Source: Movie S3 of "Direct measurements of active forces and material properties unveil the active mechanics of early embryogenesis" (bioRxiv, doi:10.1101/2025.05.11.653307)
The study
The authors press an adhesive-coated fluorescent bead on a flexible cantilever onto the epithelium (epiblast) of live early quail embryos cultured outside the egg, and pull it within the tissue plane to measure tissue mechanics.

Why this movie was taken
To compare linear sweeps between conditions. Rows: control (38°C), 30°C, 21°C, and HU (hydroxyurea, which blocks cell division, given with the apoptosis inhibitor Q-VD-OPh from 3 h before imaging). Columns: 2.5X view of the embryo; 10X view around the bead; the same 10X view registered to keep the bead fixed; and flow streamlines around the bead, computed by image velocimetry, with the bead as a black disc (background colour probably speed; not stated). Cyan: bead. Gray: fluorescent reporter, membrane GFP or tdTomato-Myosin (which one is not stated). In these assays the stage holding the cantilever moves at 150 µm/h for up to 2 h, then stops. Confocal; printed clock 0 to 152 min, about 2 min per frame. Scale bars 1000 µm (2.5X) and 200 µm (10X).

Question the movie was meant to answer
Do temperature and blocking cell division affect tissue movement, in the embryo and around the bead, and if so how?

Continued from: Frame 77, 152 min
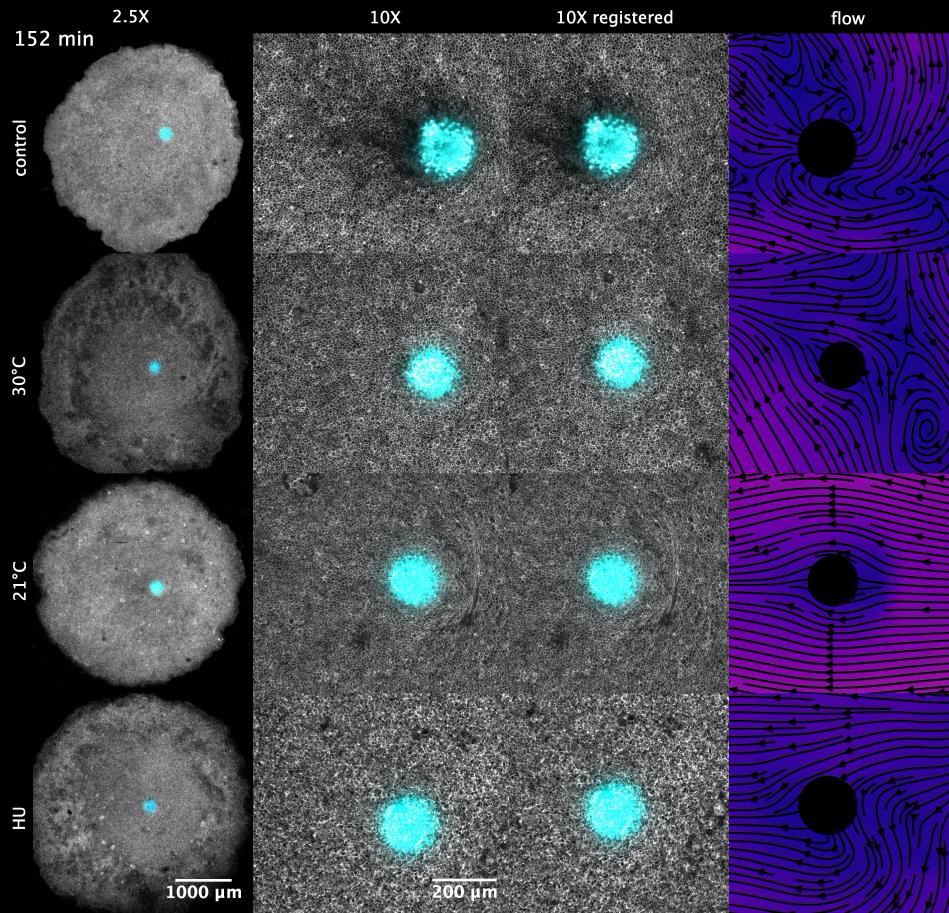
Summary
The early quail epiblast is a continuous epithelium whose junctions and actomyosin transmit force from the bead. From about 20 min, control tissue parts around its bead and closes behind it: cells near the bead are carried along while distant cells lag. By 120 min the close views show bead travel of about 355 µm in control, 235 µm at 30°C, 225 µm at 21°C and 160 µm in HU. The whole-embryo views agree for every row except control, where they show only about 240 µm. The cold sheets develop coherent but slower relative flow from about 40 min, whereas HU tissue keeps weak, curled flow. Meanwhile the control and 30°C discs spread outward, while the 21°C and HU edges barely move.

After 120 min, control, 30°C and HU beads slow and nearly stall by 152 min in the close view, as expected if pulling ended. None springs back, though an attached cantilever would prevent that. The 21°C bead keeps moving, probably because its stage does, and tissue creases ahead of it. No sheet clearly tears. Neighbour exchange cannot be followed here. In the authors' cell tracks of the same control and 21°C embryos, a control patch elongates about 2.5-fold and about 15 of 55 neighbour pairs part by 120 min, against about 10 of 55 at 21°C, so stretching contributes in both.

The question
The movie answers this partly. Around the bead, HU clearly reduces movement, and the tissue follows its bead more closely over the first 60 min (about two-thirds of its pace 200 µm to the side, against half in control). This fits a more solid-like sheet without division, and earlier work reported lower epiblast fluidity after HU with Q-VD-OPh (PMC7511600). Cooling slows relative flow on the map, but tissue to the side follows at a fraction similar to control, so slower beads explain much of it. The size of the cooling effect depends on the control clock, which is doubtful: its two magnifications run out of step, and the authors' tracked movie of the same cells carries a third pace.

At embryo scale, the disc edge spreads about 80 µm in control, 60 µm at 30°C, 15 µm at 21°C and not measurably in HU by 152 min. The spreading is probably epiboly. The strong drop at 21°C is therefore likely a temperature effect. The HU result is less secure, because its disc is partly cropped and earlier work saw tissue growth unaffected by this treatment (PMC7511600). Each condition has one embryo, cantilever stiffness is not stated and no Q-VD-OPh-only control is shown. The 152 min frame cannot compare relaxation fairly, because 21°C still moves.

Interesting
The 21°C epiblast forms arcs ahead of its bead by 140 min, sharpening into a crease about 200 µm from the bead's centre by 152 min. Cells may buckle where compression outpaces rearrangement. The arcs are clear, but folding is a moderate-confidence guess. Optical sections and pulls at several speeds would test it.

The control bead covers about 390 µm and stops in the close view, yet about 315 µm without stopping in the whole-embryo view. The mismatch is certain; its cause, perhaps different frame intervals or recordings, is not. It would bias any rate or viscosity read from this row, and acquisition times would settle it. The HU bead also drifts about 70 µm sideways and the 21°C bead about 40 µm, mostly early, possibly from tissue motion or settling of the cantilever; tracking tissue with no bead and with a stationary one would test that.

The control epiblast has a dim zone behind its bead from the first frame, and it lengthens as the bead moves. Cells there could be stretched, dragged out of focus or carrying less reporter; shading by the bead or cantilever is also possible. Confidence in any cause is low. Z-stacks, cell-area measurements and a second membrane label would separate these.

